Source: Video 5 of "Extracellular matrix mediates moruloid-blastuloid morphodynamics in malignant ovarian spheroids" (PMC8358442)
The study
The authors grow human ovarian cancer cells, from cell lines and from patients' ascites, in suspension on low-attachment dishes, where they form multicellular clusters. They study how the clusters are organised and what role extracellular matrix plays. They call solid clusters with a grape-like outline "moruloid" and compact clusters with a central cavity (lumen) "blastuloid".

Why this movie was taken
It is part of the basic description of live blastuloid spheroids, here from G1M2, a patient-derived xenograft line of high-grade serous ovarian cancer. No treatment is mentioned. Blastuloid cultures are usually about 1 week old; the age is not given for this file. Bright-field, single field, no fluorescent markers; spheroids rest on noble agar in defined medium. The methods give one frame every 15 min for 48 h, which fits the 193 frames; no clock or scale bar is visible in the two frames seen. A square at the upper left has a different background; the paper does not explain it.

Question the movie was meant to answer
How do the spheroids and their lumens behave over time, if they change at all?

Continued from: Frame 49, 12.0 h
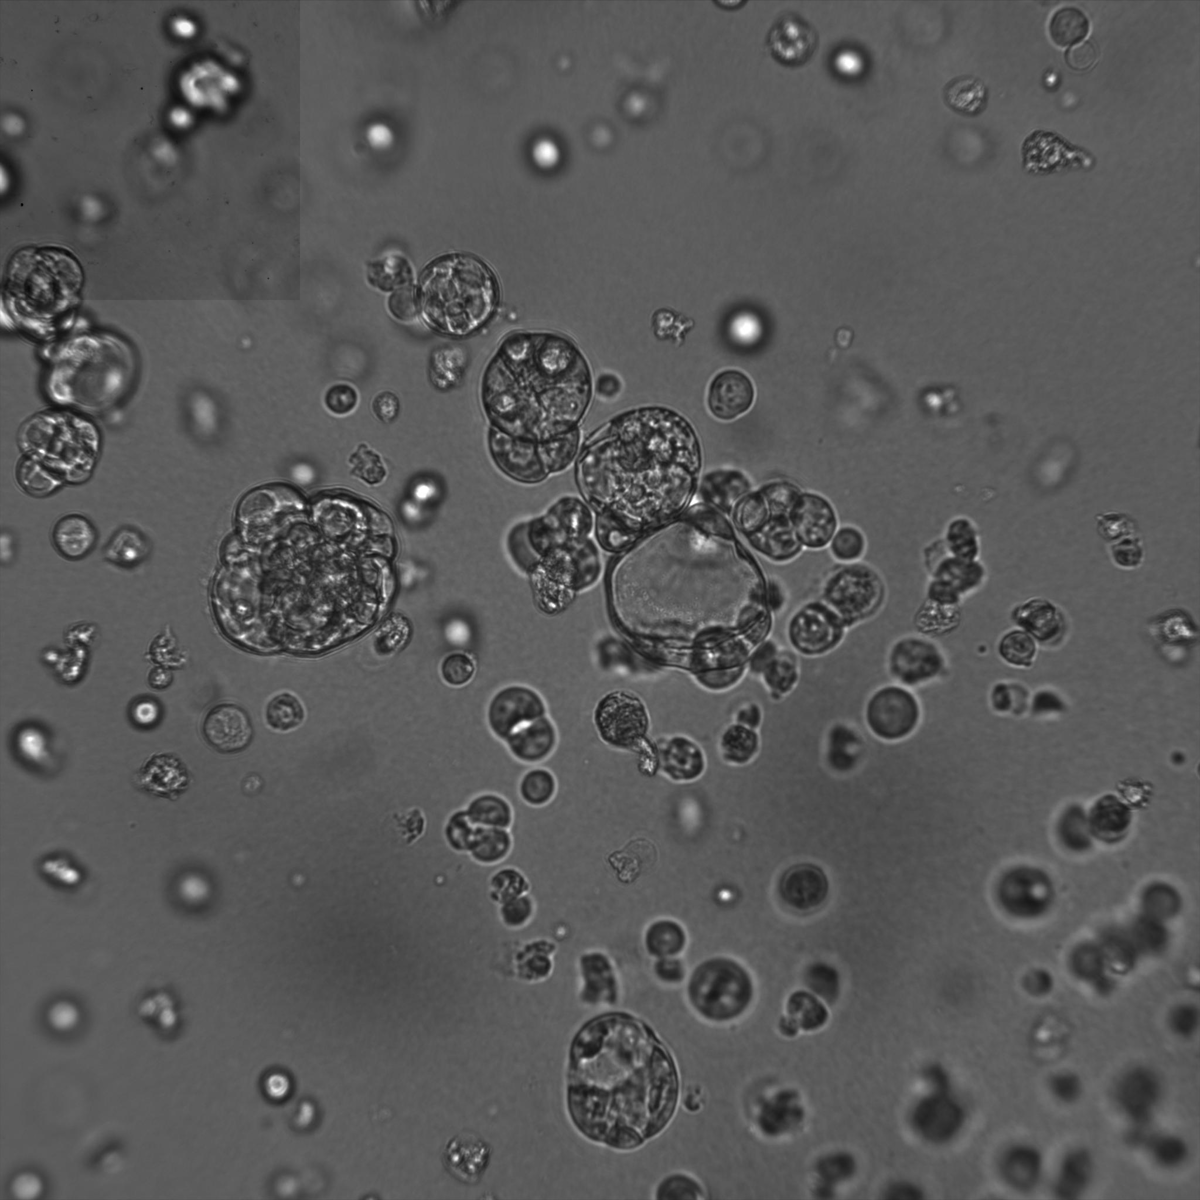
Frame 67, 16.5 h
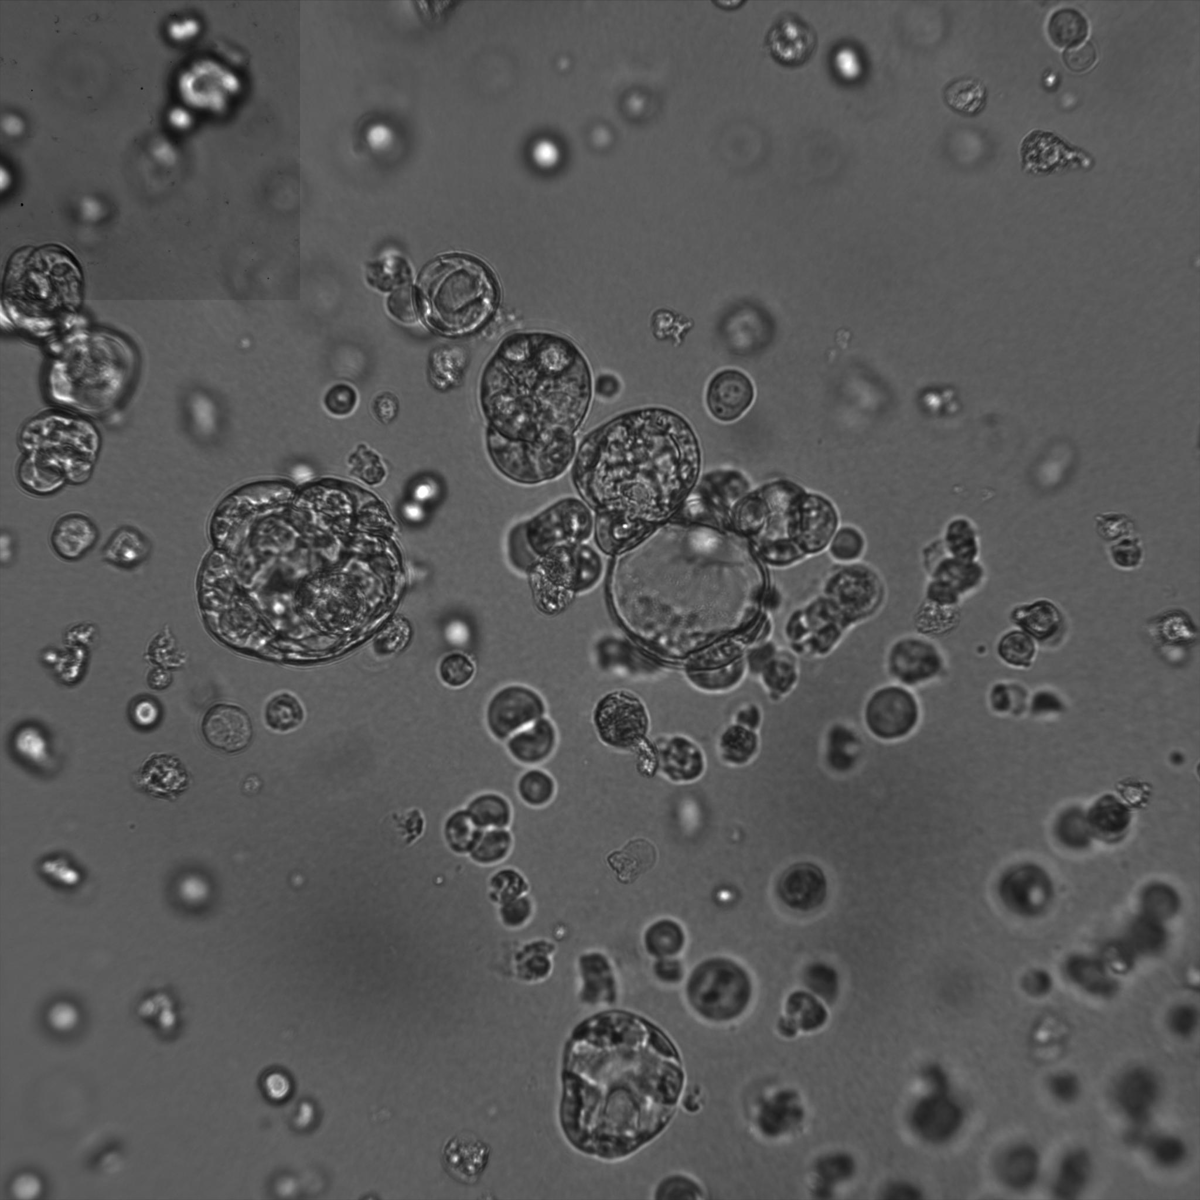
The blastuloids keep cycling out of step, and the large one shows that a leak need not wreck its wall. It swells to a broad, rounder shape by 14.0 h, then within one 15-minute interval, by 14.2 h, loses 15–20% of its width and height. If depth shrank similarly, that is nearly half its volume, its most abrupt collapse so far, and very probably lumen fluid escaping while the wall recoiled. Fine granules stay outside the retracted rim, either residue on the former surface or released contents. It then re-expands over two hours until, at 16.5 h, it is nearly 10% wider than at 12.0 h, again fitting slow fluid uptake and fast release. Its rim bulges flatten and clear spaces open inside, so fluid is probably spreading through several pockets.

The central blastuloid loses its flattened upper wall and becomes round again with little gain in width, so its wall has probably regained tension. The lowest spheroid widens by about 10% as its pale cavity enlarges between cells pushed to the edge.

Above the central pair, the grooves and cell outlines between a spheroid and its attached lobe become less distinct, perhaps through compaction, though turning could look similar. The central blastuloid and its partner remain unfused.

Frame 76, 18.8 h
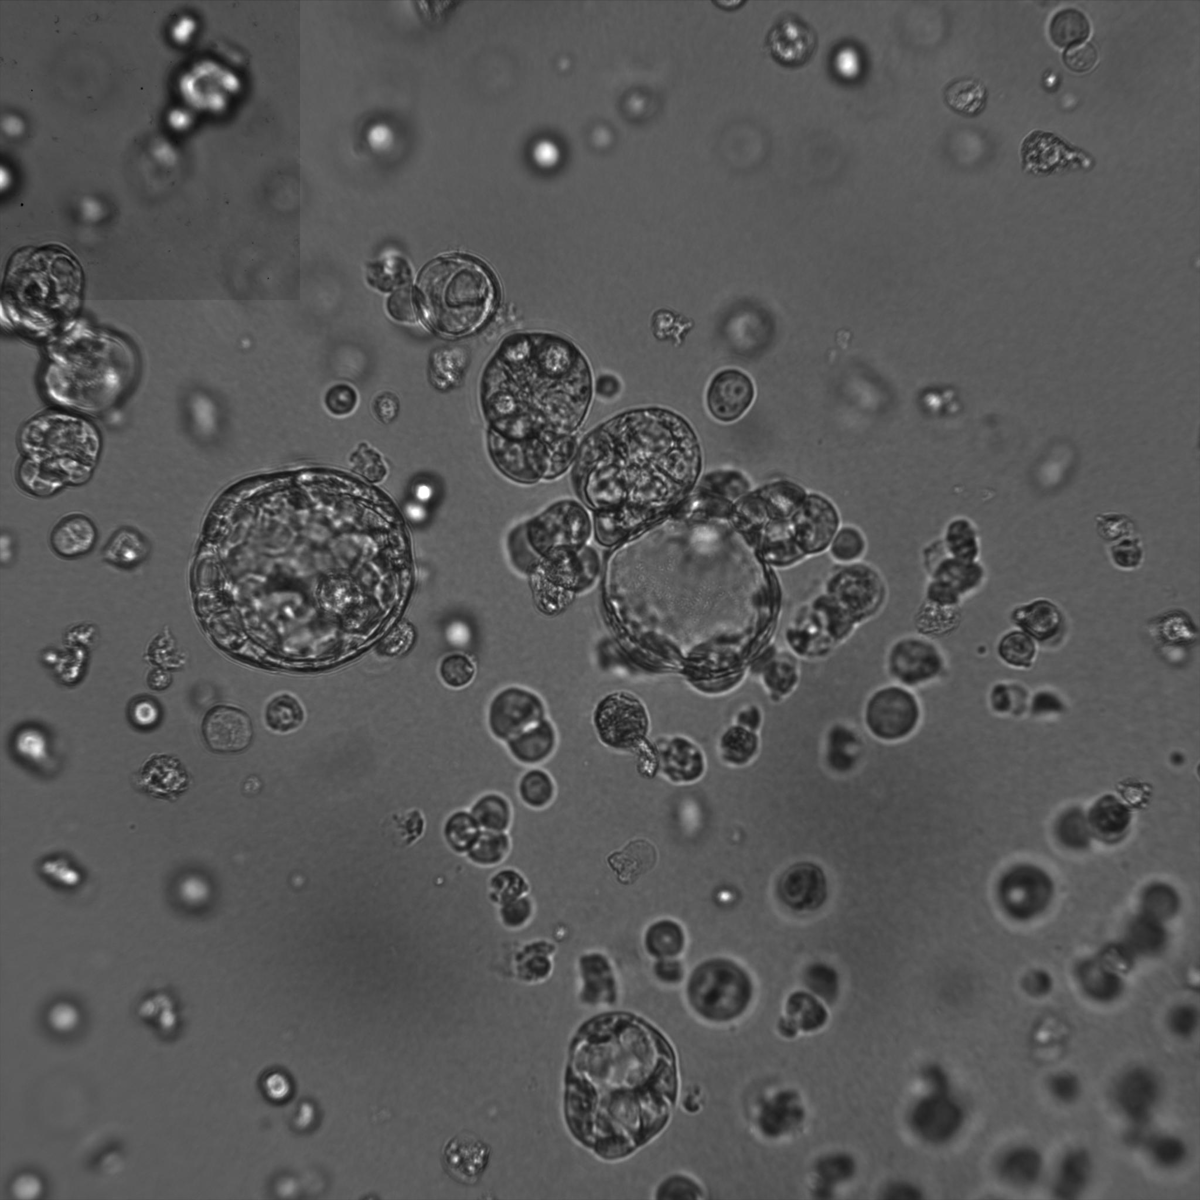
The two largest blastuloids fill together over this interval while the lowest spheroid loses volume, so their phases can overlap by chance without a shared rhythm. The large blastuloid gains another 7–10% in width and height. Its lobed edge smooths by about 17.5–18.0 h, and by 18.8 h a nearly continuous double contour surrounds the granular interior. Wall cells are probably being flattened into a tauter layer as separate pockets merge or come under a common pressure. The inner material persists, so it has not become an empty cyst.

The central blastuloid widens by roughly 10% while staying round and clear, which makes renewed fluid uptake more convincing than the recovery of wall tension alone that I inferred at 16.5 h. The lowest spheroid narrows by about 5–8%, mostly early, and a rounded clear compartment remains beside crowded cells. A partial leak is likely, though turning could contribute. The central blastuloid's partner keeps its size while its internal pattern changes, again fitting turning or cell rearrangement, and the two remain unfused.

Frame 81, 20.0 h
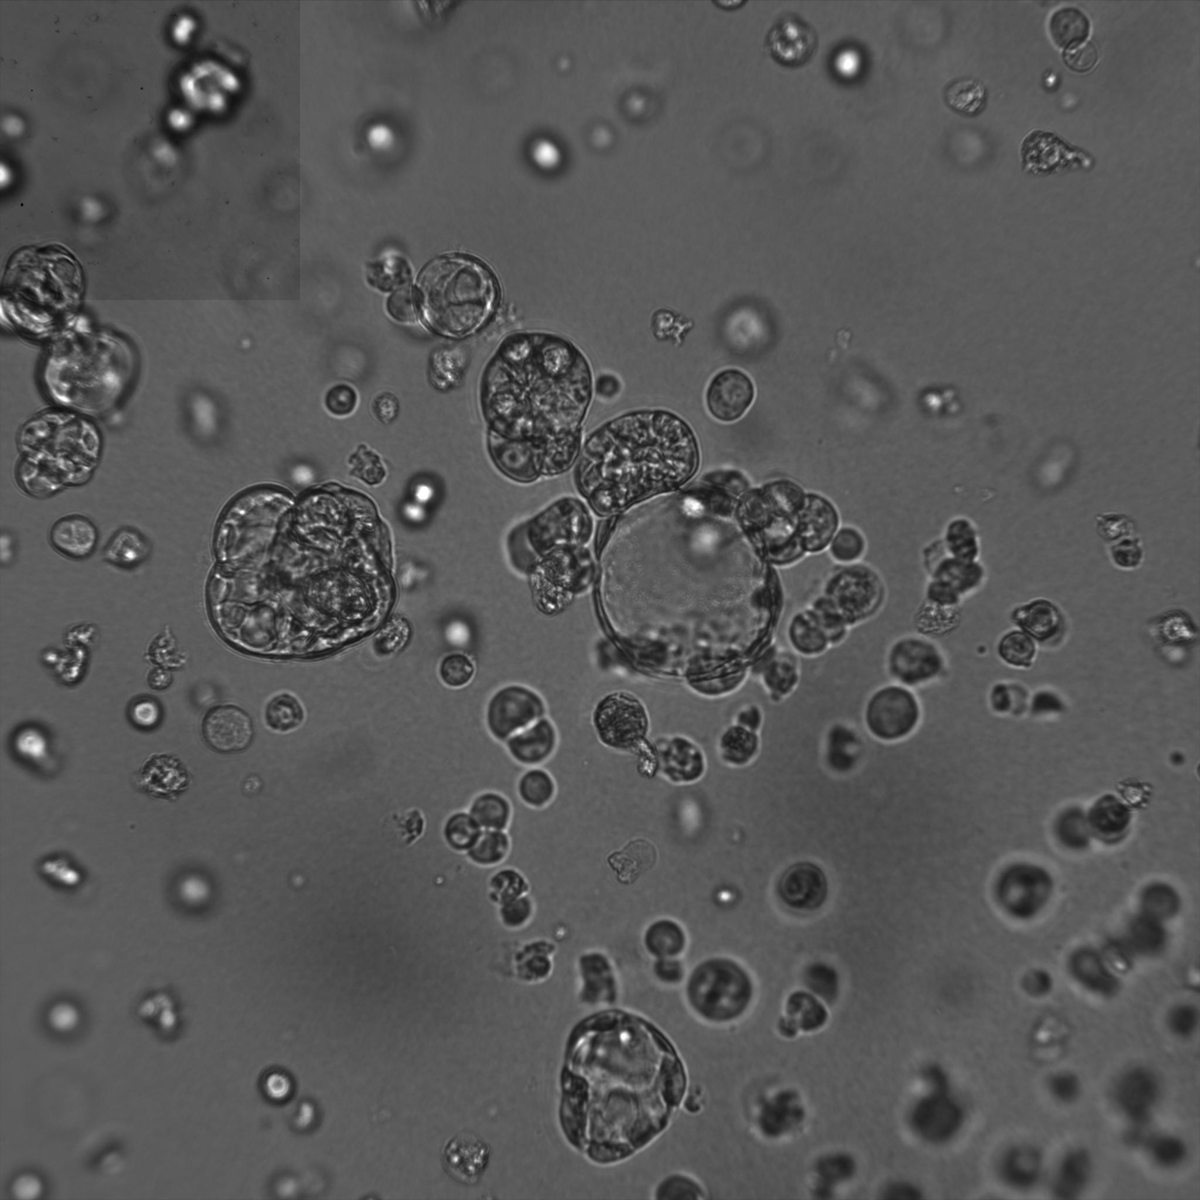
The large blastuloid reaches its fullest, tautest state since about 2 h and then fails abruptly: it holds full size at 19.0 h, and one frame later, at 19.2 h, it is about 13% narrower. If its depth shrank similarly, it lost about a third of its volume in 15 minutes, so lumen fluid very probably escaped through a breach, with elastic or actomyosin recoil drawing the wall in. The slack wall then creases, and by 20.0 h deep clefts separate a crowded cell mass from clearer compartments on the far side from the central blastuloid. It regains slight width by 19.8 h, then loses it, so any reseal is probably incomplete.

The central blastuloid keeps swelling, by about 5% in width and more in height. Its partner flattens against it and the tapered tissue between them shortens, suggesting that the pressurised lumen deforms a softer neighbour, still without fusion. The lowest spheroid reverses its earlier loss, widening by about 10% as its clear compartments enlarge and thin the cells along its edge.

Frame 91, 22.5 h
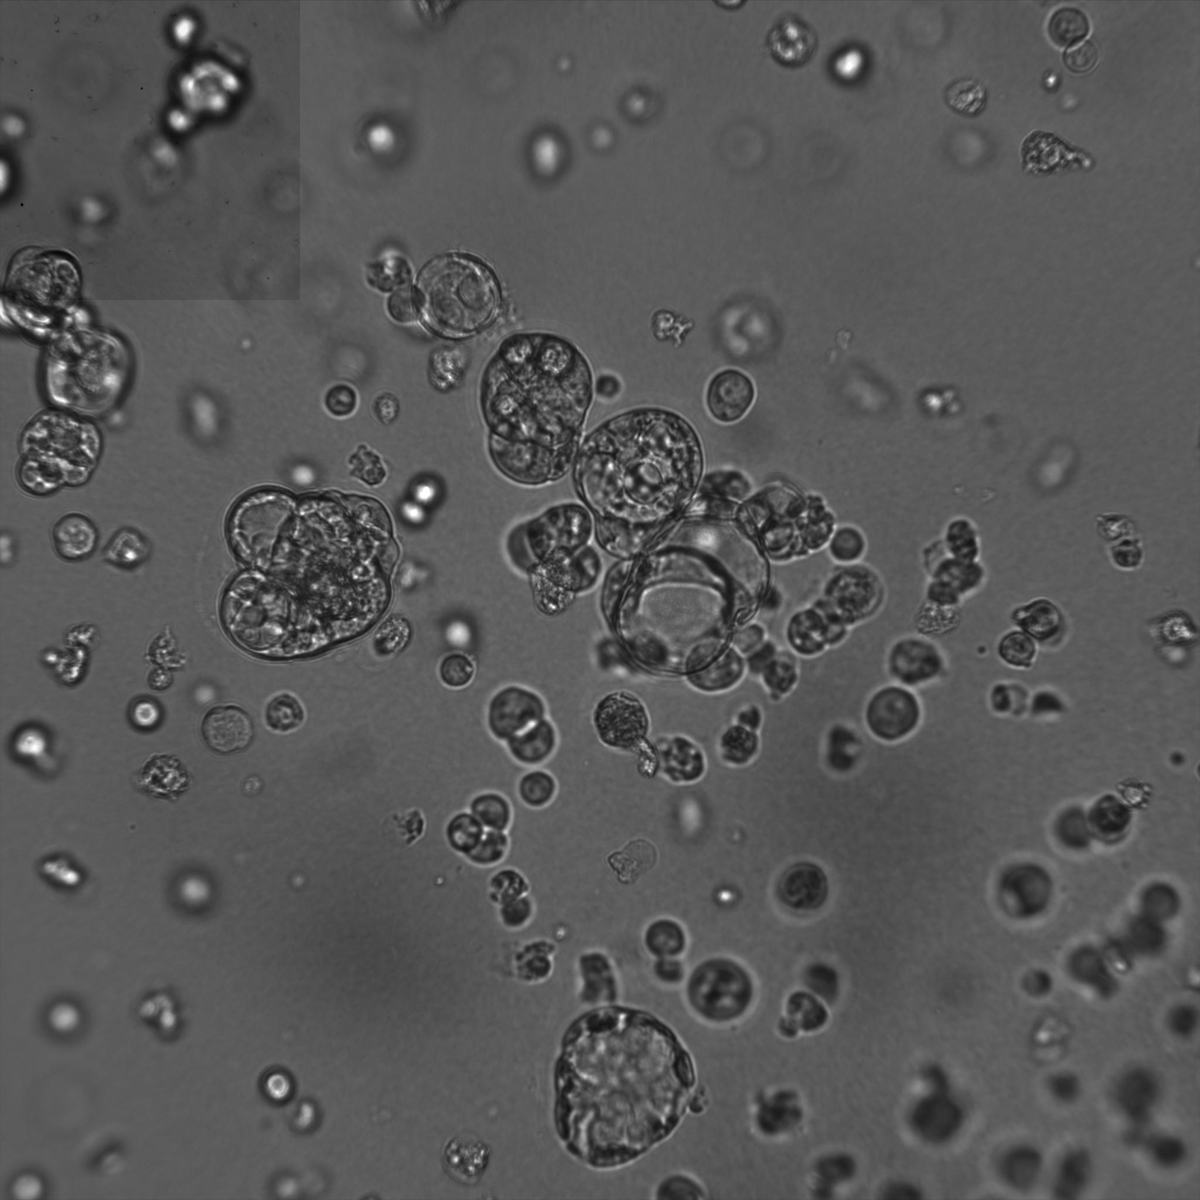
The central blastuloid now fails, its largest collapse so far. It stays full until about 21.8 h, although a faint curved fold crosses its wall at 21.0 h and disappears again. At 22.0 h its upper wall sags sharply inward, and by 22.5 h the thick cell-bearing contour has shrunk to about two-thirds of its former width. Lumen fluid has probably escaped, with recoil or actomyosin contraction drawing the cells inward. A thin, smooth contour remains near the old rim. It could be a matrix shell from which cells retracted, or a thinner, still-inflated part of the wall; bright-field cannot decide.

Its flattened partner rounds up as the neighbour slackens, supporting the view that lumen pressure was deforming it. They remain unfused.

The large blastuloid has not refilled: it ends about 5% narrower, and its clear compartments round into separate lobes, so some pockets probably remain sealed. The lowest spheroid widens by about 10%; its internal partition fades and cells flatten along the edge, suggesting that fluid pockets are merging, though turning could contribute.

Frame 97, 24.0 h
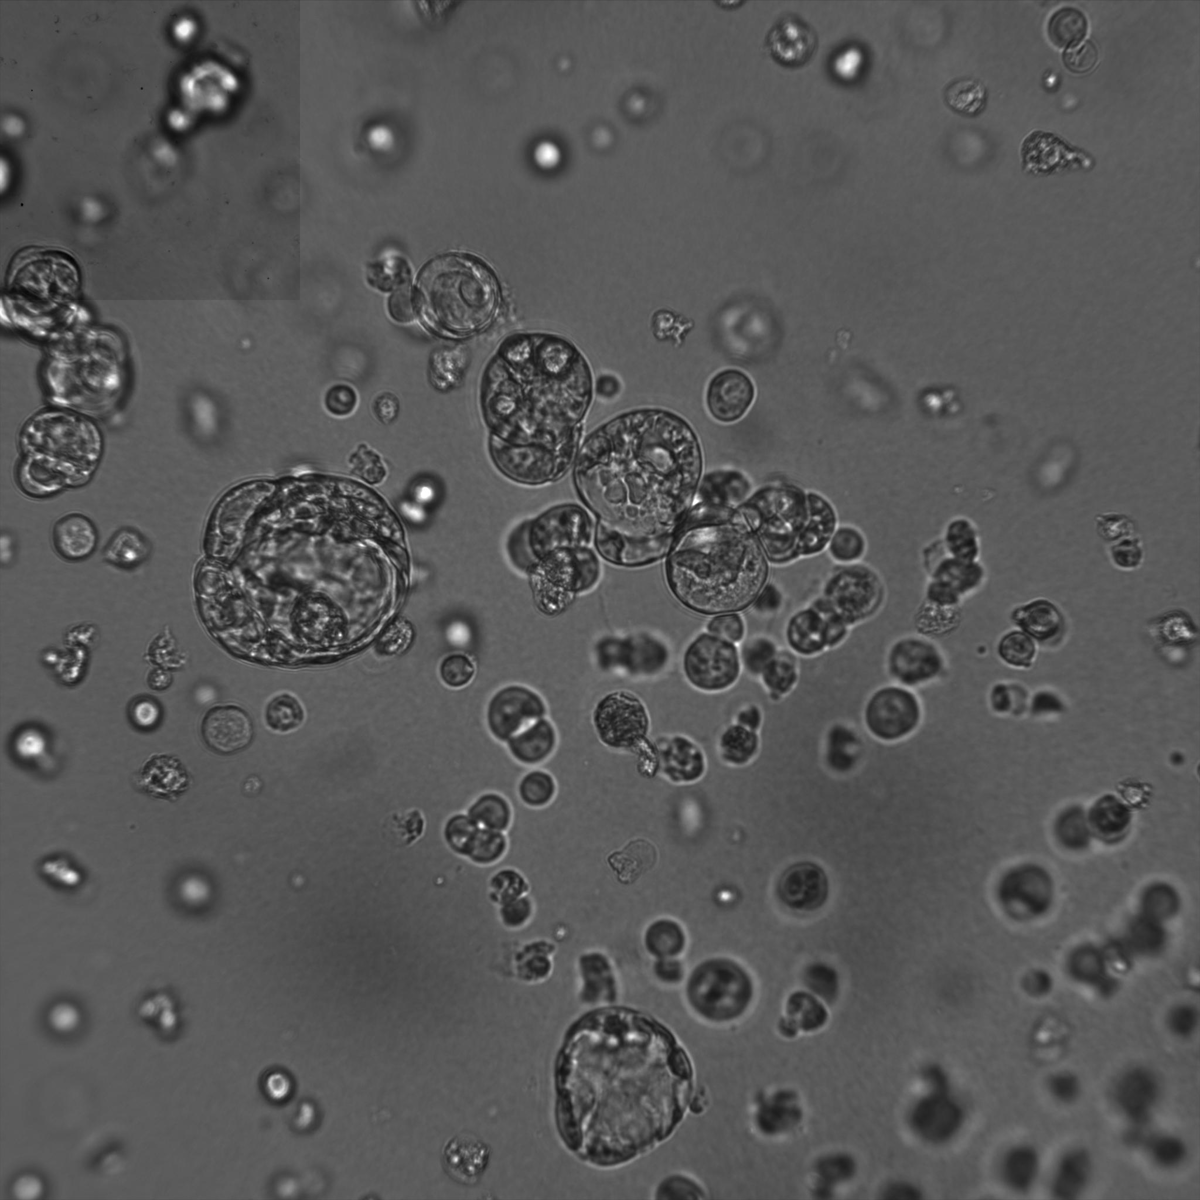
The central blastuloid completes its collapse while the large one refills, so a failed wall in one does not prevent recovery in another. The central one still holds its broad outline at 23.2 h; by 23.5 h two small adjoining bodies lie there, and by 23.8 h one rounded spheroid stays beside the partner, about 40% narrower than the former outline. Lumen escape with elastic or actomyosin recoil is the likely cause, though part of the wall may have pinched off or left focus. The smooth outer contour vanishes with it, making inflated wall likelier than the free-standing matrix shell I proposed. The partner's tissue relaxes into the freed space, still unfused.

The large blastuloid widens by about 20%, steadily over the whole interval, which again fits gradual fluid uptake. From 23.2 h a broad lumen opens around a compact inner mass, pressing cells and side compartments into crescents, so pockets have probably merged. The lowest spheroid barely changes.

